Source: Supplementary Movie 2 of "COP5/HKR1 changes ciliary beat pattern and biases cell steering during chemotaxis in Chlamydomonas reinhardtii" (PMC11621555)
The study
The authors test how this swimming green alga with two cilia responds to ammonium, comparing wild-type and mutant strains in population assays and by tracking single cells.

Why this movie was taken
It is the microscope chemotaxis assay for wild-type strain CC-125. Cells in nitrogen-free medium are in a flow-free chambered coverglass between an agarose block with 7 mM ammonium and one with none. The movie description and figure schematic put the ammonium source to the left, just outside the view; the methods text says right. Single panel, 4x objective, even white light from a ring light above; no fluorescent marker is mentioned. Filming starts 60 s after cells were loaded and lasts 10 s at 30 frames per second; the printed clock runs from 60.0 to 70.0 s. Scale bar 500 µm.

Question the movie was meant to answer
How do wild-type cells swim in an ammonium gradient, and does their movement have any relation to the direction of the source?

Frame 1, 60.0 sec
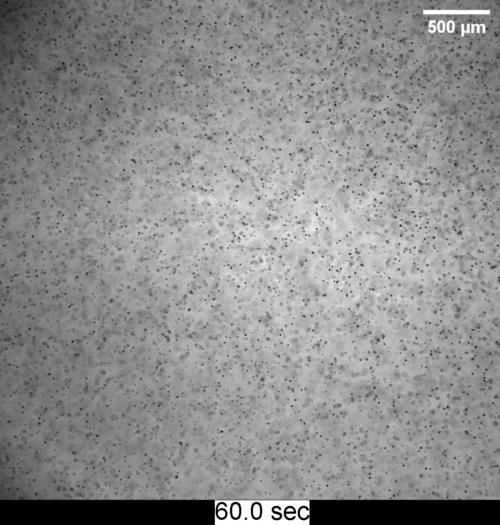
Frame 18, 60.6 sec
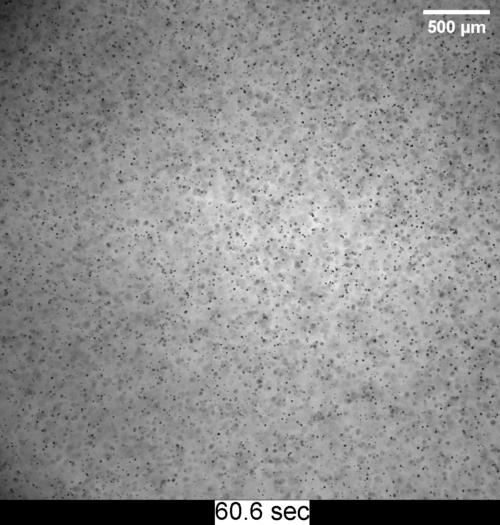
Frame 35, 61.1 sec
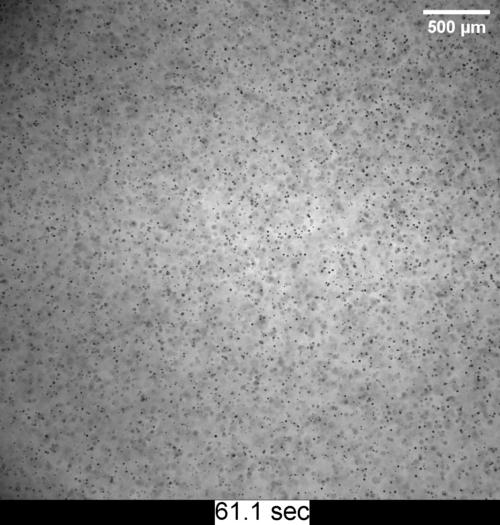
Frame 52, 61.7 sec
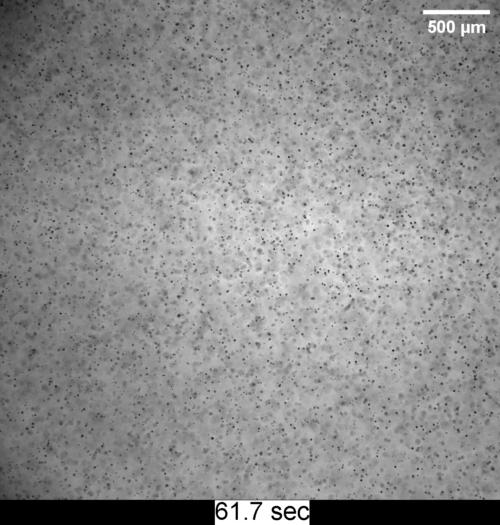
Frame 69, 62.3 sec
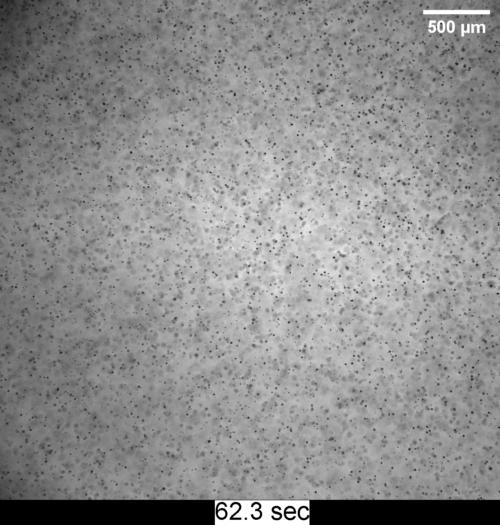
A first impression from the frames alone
A changing current in a nominally flow-free chamber slows, then nearly doubles within five seconds. Non-swimming cells are carried at about 50 µm/s at first, 42 µm/s at 63.3 s and 79 µm/s at 68.6 s, and end about 600 µm closer to the presumed source. Viscosity should damp motion left over from loading within seconds in a thin layer, so flow that is still accelerating a minute after loading needs a live driver. Candidates are bioconvection from the cells' own weight, thermal convection, evaporation, or a density current fed by solute leaving the block. The last would tie the flow itself to the ammonium and could carry cells sourceward at one depth without any sensing. The choice among these is inference.

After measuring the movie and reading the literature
A hidden current carries algae toward the ammonium
In one film of a chamber described as flow-free, the liquid drifts at about 50 and then 80 micrometres per second toward the labelled ammonium side, carrying cells that barely swim, and after this drift is subtracted the cells that do swim point mostly the other way.

Not tested first: there are no beads, replicate, no-ammonium or knockout film, so neither the cause of the current nor its generality can be settled. What follows holds for one ten-second clip.

The clip was meant to show wild-type Chlamydomonas swimming up an ammonium gradient in still liquid. The liquid is not still. Correlation finds one strong moving component, far above a time-shuffled control. Of 266 cells followed throughout, 249 are carried with it: about 50 µm/s for four seconds, about 80 at the end, 605 µm nearer the labelled source. Speeding up appears in 242 of 249. Two corrections to the first reader: the early slowing is mainly a turn, and a 2.6 Hz wobble, probably image shake, rides on top.

Is it fluid? The velocity field is jet-like, not a rigid shift. One cell stays put for five seconds while 14 of 14 carried neighbours travel 282-334 µm; it is a single good mark. Carried cells differ from local flow by a median of only 2.2 µm/s, and the true swimmers form a ring of about 105 µm/s centred on the flow.

The consequence matters most. With the paper's four-second rule, 887 of my 1,187 tracks point to the source and 28 to the sink; 763 of the 887 are carried cells. Fig. 5B shows a similar fan of similar length as migration. Earlier work put ammonium migration at 0.3-1.2 µm/s, far below this drift. With flow removed, swimmers point away from the labelled source in 898 tracks against 351 towards it, in 12 of 12 time windows and 16 of 16 tiles. A sideways bias is nearly as large (810 down, 409 up), and in the laboratory frame swimmers still go sourceward, 75 to 28. Methods and figure disagree on the source side, so this may be attraction with a swapped label, shear orientation or a light response; it should not be read as repulsion.

The driver is inference. In 1-2 mm of liquid, loading motion should die in about a second, and left-over motion should not speed up; but this sample's depth is not stated. Field-wide changes within a second weakly favour air movement, tilt or a chamber-scale roll over a slow solute current. The two-hour movie shows tongues consistent with flow. Passive transport in algal chambers is known; the measured current in this assay is the new part. The paper's other assays are not tested here.

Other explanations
Stage or camera travel, 0.03 for the drift: for, synchronous slow changes and a shared 2.6 Hz shake; against, non-rigid field and the one stuck cell against 14 of 14 moving neighbours.
Joint swimming up the gradient, 0.02: against, carried cells differ from local flow by a median 2.2 µm/s, and the swimmer ring centres on their velocity. Ammonium migration was put at 0.3-1.2 µm/s before.
Residual loading flow, 0.1: against, speed rises; for, this sample's depth is unstated.
Solute density current, 0.15: for, direction fits if the source is left; against, second-scale field-wide changes; the dye control spreads slowly over 2 h, but in a separate water-only chamber.
Bioconvection, about 0.2: for, tongues in the 2 h movie and known algal rolls up to about 25 µm/s in a far denser suspension; against, stated density only 10^6/ml.

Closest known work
Nearest opened: PMC13014229, light-driven bioconvection rolls of Chlamydomonas that carry passive beads. Same: passive transport by bulk flow in an algal chamber. Differs: light-driven, 3x10^7 cells/ml, beads, no ammonium.
PMC10319813 (opened; overlapping authors): ammonium chemotaxis in Petri dishes at 0.6-1.2 µm/s, citing about 0.3 in a microfluidic device. Same organism and stimulus; movement is read as cell behaviour, and the passages read do not discuss convection.
PMC11621555 (source, opened): same movie, drift read as migration.
PMC11789023 and PMC3297605: abstracts only.
Left as new: the measured current in this assay, and that 763 of 887 sourceward tracks here are carried cells. No such re-reading turned up in my 8 searches.

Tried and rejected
Sloshing as the 2.6 Hz motion: my estimate for a shallow 30 mm trough is near 2 Hz, but the stuck cell shares the wobble (gain 0.92 ± 0.08), favouring image shake.
Static marks from the time mean: one clear spot besides the scale bar.
Depth shear from blur classes: sharp and blurred structure differ by about 9 µm/s late in the clip, without a depth sign.
Linking bias: same asymmetry in reversed, prior-free tracking.
Swimmers in slower fluid: ring offset only (-1, 2) µm/s.
A neutral result: over all tracks of at least 4 s, carried cells included, flow-frame segments split 2061 left and 2025 right; residuals of carried cells dominate that count, and the bias appears only when swimmers are separated.

